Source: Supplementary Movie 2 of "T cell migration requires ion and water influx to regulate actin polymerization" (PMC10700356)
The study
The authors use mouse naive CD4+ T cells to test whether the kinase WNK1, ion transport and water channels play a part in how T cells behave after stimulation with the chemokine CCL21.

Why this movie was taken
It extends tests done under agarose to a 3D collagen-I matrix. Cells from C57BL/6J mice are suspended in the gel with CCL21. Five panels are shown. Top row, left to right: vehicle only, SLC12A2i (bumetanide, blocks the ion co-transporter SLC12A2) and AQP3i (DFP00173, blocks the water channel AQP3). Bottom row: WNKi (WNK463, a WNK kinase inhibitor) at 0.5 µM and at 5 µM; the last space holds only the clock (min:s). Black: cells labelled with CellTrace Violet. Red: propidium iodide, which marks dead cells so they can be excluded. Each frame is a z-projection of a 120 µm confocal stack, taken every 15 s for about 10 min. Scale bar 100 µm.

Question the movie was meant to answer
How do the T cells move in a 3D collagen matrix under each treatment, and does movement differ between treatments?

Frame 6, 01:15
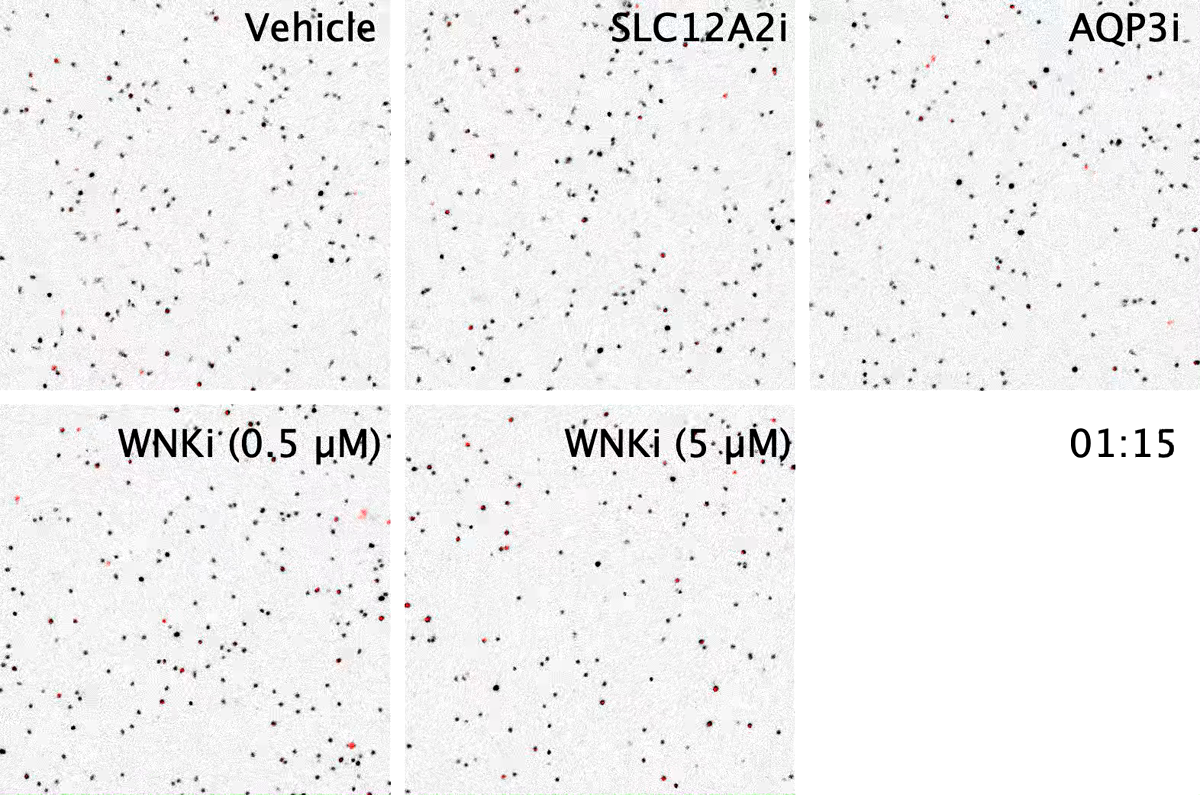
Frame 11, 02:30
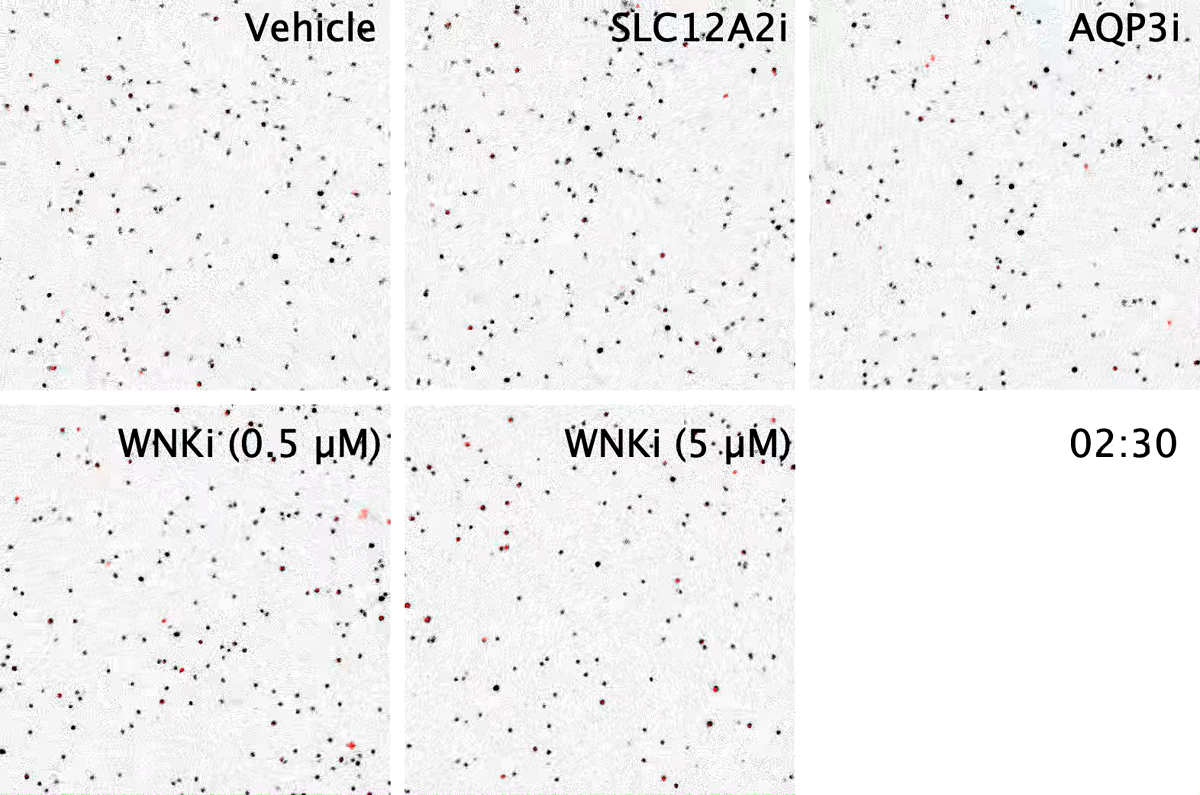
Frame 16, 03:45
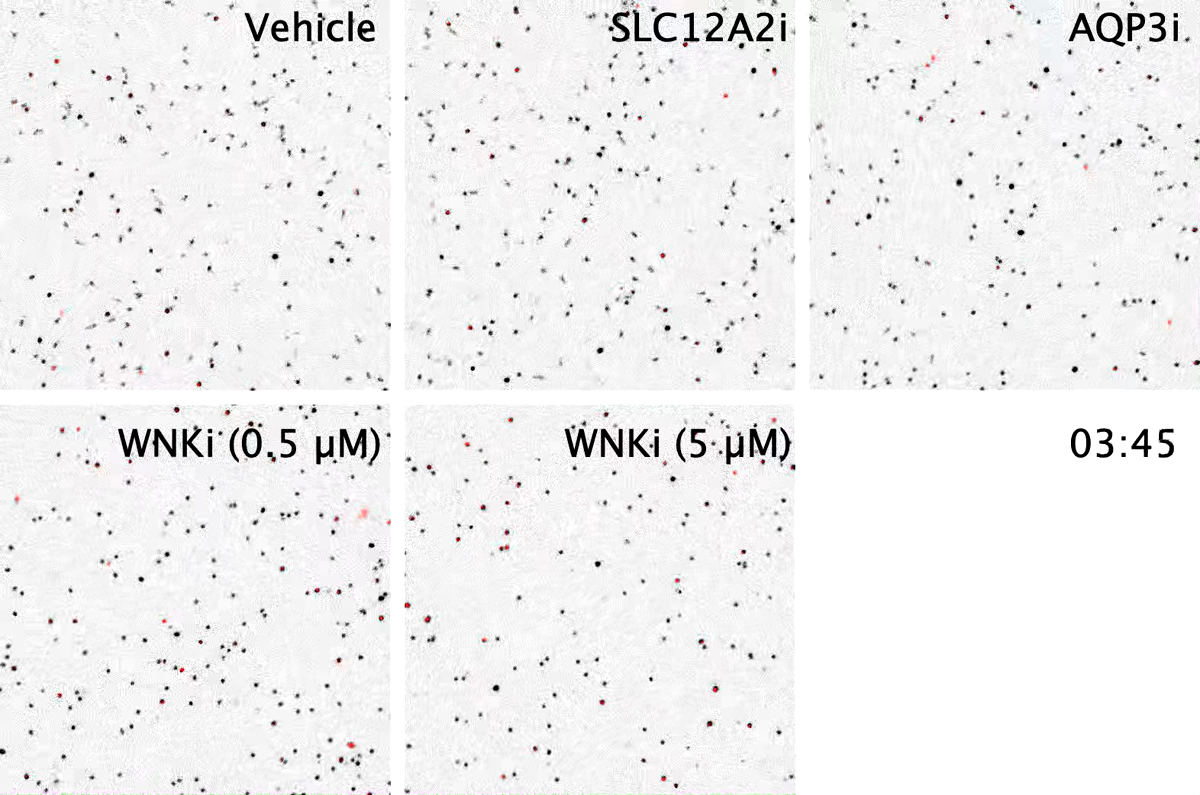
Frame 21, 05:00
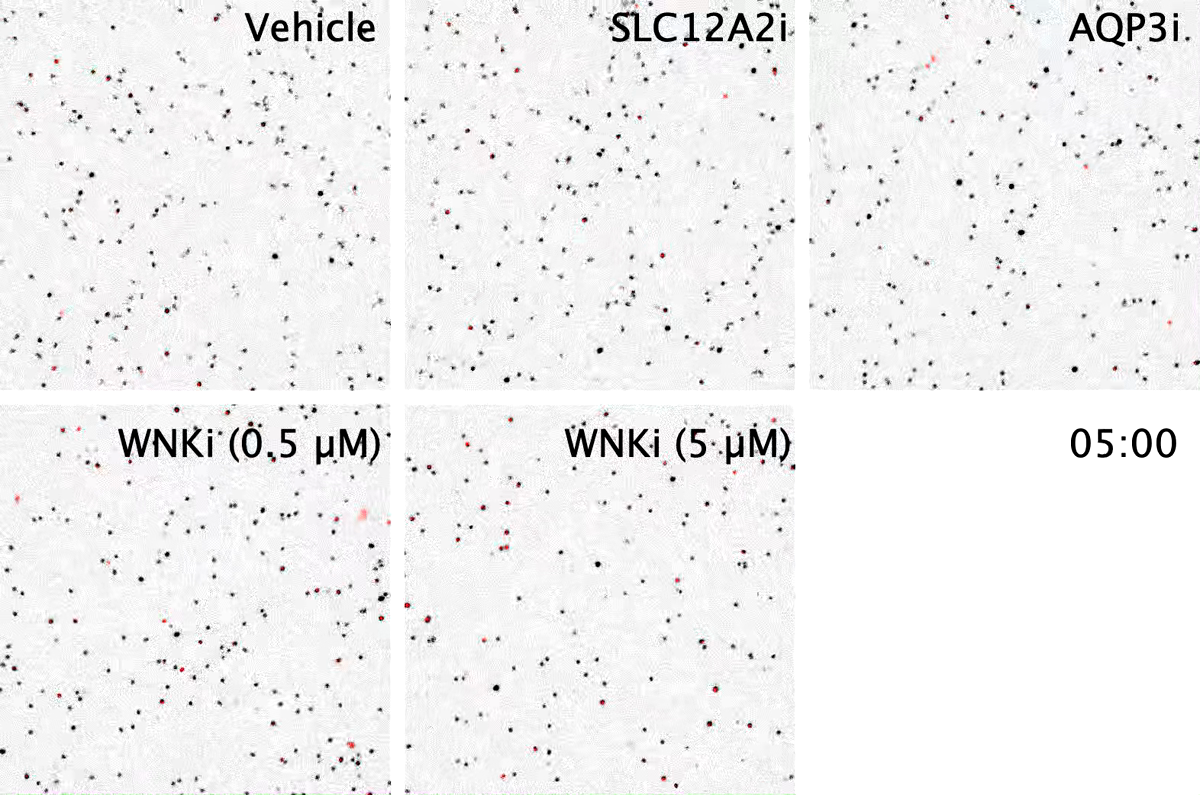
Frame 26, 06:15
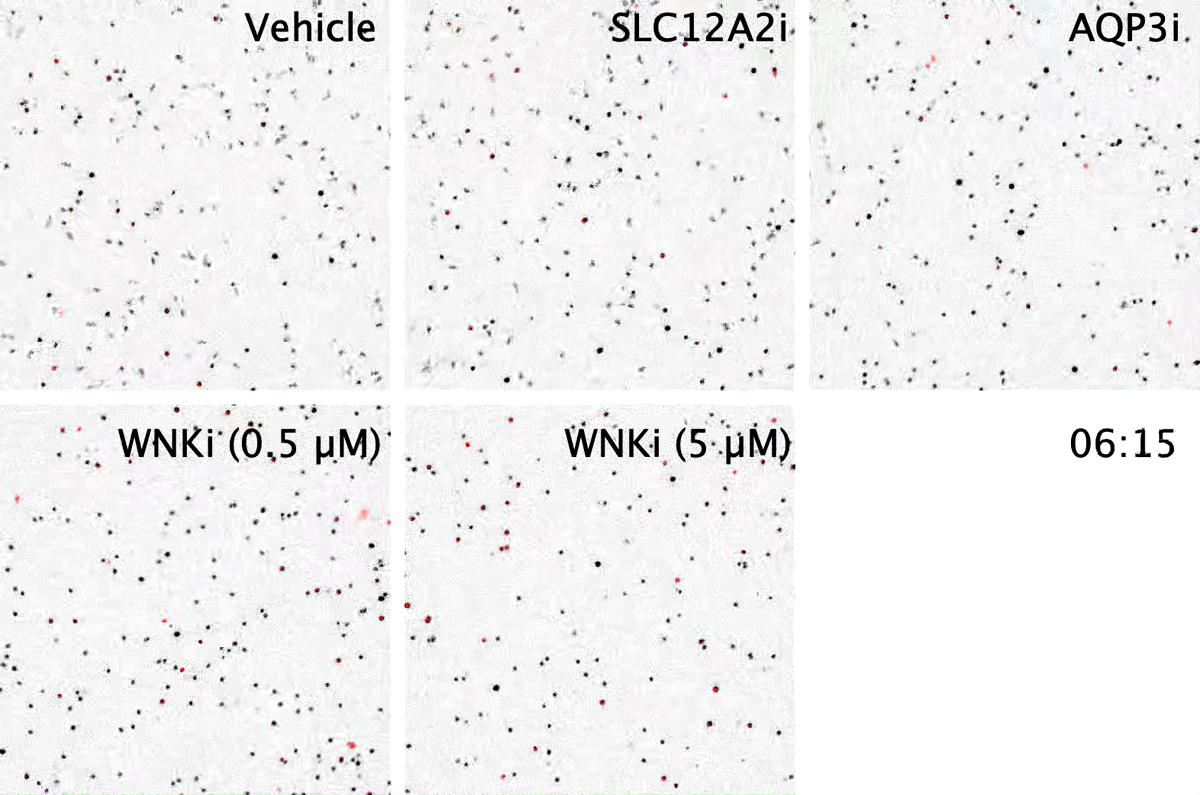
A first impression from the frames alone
Blocking the water channel restrains T cells far more than blocking the ion co-transporter placed upstream of it. Seen: from the first minute, fewer than one AQP3i cell in ten shifts by half a cell length in any interval, while SLC12A2i cells move almost as often as vehicle cells. By the end about 17% of AQP3i cells have strayed beyond 10 µm, against about 60% (SLC12A2i) and 70% (vehicle). A simple linear chain (WNK1, then SLC12A2, then water through AQP3) would predict more similar effects. Inference: other ion importers may supply the osmotic pull when SLC12A2 is blocked, AQP3 may also act by carrying hydrogen peroxide or glycerol, or bumetanide may block its target incompletely in collagen. Each treatment is a single gel, so preparation differences remain possible.

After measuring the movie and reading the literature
Water-channel drug stalls T cells; ion-transporter drug slows slightly
In one collagen gel per treatment, only 21 of 122 tracked T cells given a drug against the water channel AQP3 strayed more than 10 µm in ten minutes, against 81 of 135 given a drug against the ion transporter placed upstream and 94 of 137 untreated; the paper already plots this difference.

No other movie repeats this comparison, no genetic or dose test exists in collagen, and each condition here is one gel; what follows describes these gels only.

A migrating T cell is thought to take in ions through SLC12A2 and then water through AQP3, swelling its front so that actin can grow. In a strict single-file chain, blocking either step fully should slow the cell alike. In this movie it does not. Over ten minutes 94 of 137 vehicle cells, 81 of 135 bumetanide (SLC12A2i) cells and 21 of 122 DFP00173 (AQP3i) cells strayed beyond 10 µm; in the WNK-inhibitor gels 3 of 129 and 0 of 84 did. Nearest-cell counts and whole-field correlation, which need no linking, give the same order, as do the four quadrants and seven analysis settings. Drift was zero.

Two results cut against the first reader's wording. Bumetanide cells do move less than vehicle in several measures, for example 248 of 4,788 large steps against 363 of 4,578, although excursion alone does not resolve it (p=0.16). And the brightest third of cells moves least in all three gels, so not all slow cells reflect the drug.

The ranking is in the paper. Supplementary Fig. 3c gives one star for SLC12A2i and four for AQP3i, from two pooled experiments. Membrane-proximal actin, actin-membrane spacing and actin flow rank the drugs the same way.

The cause is untested. Incomplete bumetanide block is less likely because deleting SLC12A2 also slows cells only modestly under agarose, but drugs were added over set gel without a target readout. Peroxide is weakened by catalase data, again under agarose. Other ion routes are plausible, since lowering sodium chloride slows cells more, but the authors withdrew their evidence for compensation after review. An off-target action of DFP00173 stays open, with no AQP3-deficient cells.

One point sharpens the puzzle: both drugs abolish the CCL21-induced volume increase, yet movement differs widely. Redundant ion entry alone does not explain that. The same group later found a split in T-cell activation, where SLC12A2 block does nothing and AQP3i reduces signalling and proliferation; there bumetanide left volume unchanged, so it is not the same dissociation.

I rate the observation as confirmed, already published, with its cause unresolved. The deciding test is DFP00173 on AQP3-deficient T cells in collagen, with volume and movement measured in the same cells.

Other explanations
1) DFP00173 off-target, about 25%. For: one drug; no AQP3-deficient cells here, knockout attempt failed; an AQP4 drug also slowed cells without detectable Aqp4 mRNA. Against: only 7/129 AQP3i tracks propidium-positive, which argues against killing, not against off-target action; published AQP3-deficient T cells migrate poorly, as cited.
2) AQP3 acting through hydrogen peroxide or glycerol, about 10%. For: Hara-Chikuma 2012 as described in checks. Against peroxide: 20 U/ml catalase did not slow cells; the plot marks a significant difference with a similar median. This was under agarose and removes extracellular peroxide; glycerol was not tested for migration.
3) Bumetanide incompletely active in the gel, about 8%. For: drugs were added over already set collagen about 30 min before imaging and no target readout was made in the gel. Against: small knockout effect under agarose.
4) Single-gel preparation difference, about 6%. For: one gel each, investigators not blinded. Against: two pooled experiments show the same order. The published medians (about 5 vs 9 µm/min) are less extreme than the movie, partly because frame-to-frame speed has a noise floor (1.4 µm/min here, in nearly immobile gels).
5) Tracking, drift or compression artefact, under 1%.

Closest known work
Nearest: PMC10700356 itself (opened): same gels, same ranking, plotted. What is left as new is only the mover fraction (21/122 vs 81/135) behind the published speeds.
PMC11845700 (opened): same group, T-cell receptor stimulation. SLC12A2 inhibition or loss did not change ERK activation or division, AQP3i reduced both. Same split between drugs, but for activation; and there bumetanide also left volume unchanged, unlike the CCL21 case.
PMC13760500 (review, opened): SLC12A2 or OXSR1/STK39 loss weaker than WNK1 loss; no drug comparison in the passages read.
PMC12191162 (opened): DFP00173 reduced human blood mononuclear cell Transwell migration only with LPS; no SLC12A2 arm in the passages read.
PMC4863152 (opened): fewer AQP3-deficient CD4 T cells reach the lung; cites Hara-Chikuma 2012, which was not found in the searchable set and not opened.
PMC3936893 (not opened; abstract): bumetanide-sensitive transport in glioma migration.

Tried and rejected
Rejected as causes: drift, propidium-positive cell excess, uneven fields, codec change at frame 31, frame linking, dead-cell threshold, track-length rule and cell brightness. Raw path speed was dropped as main readout because nearly immobile gels still read about 1.4 µm/min. My own first statement that bumetanide 'hardly changes' movement was withdrawn: seven measurements show a small reduction. WNKi 5 µM frame 1 has extra faint detections (125 live detections against 92 at frame 10) and is not relied on. Movies 1 and 3 were not opened: they have no AQP3i or bumetanide arm.

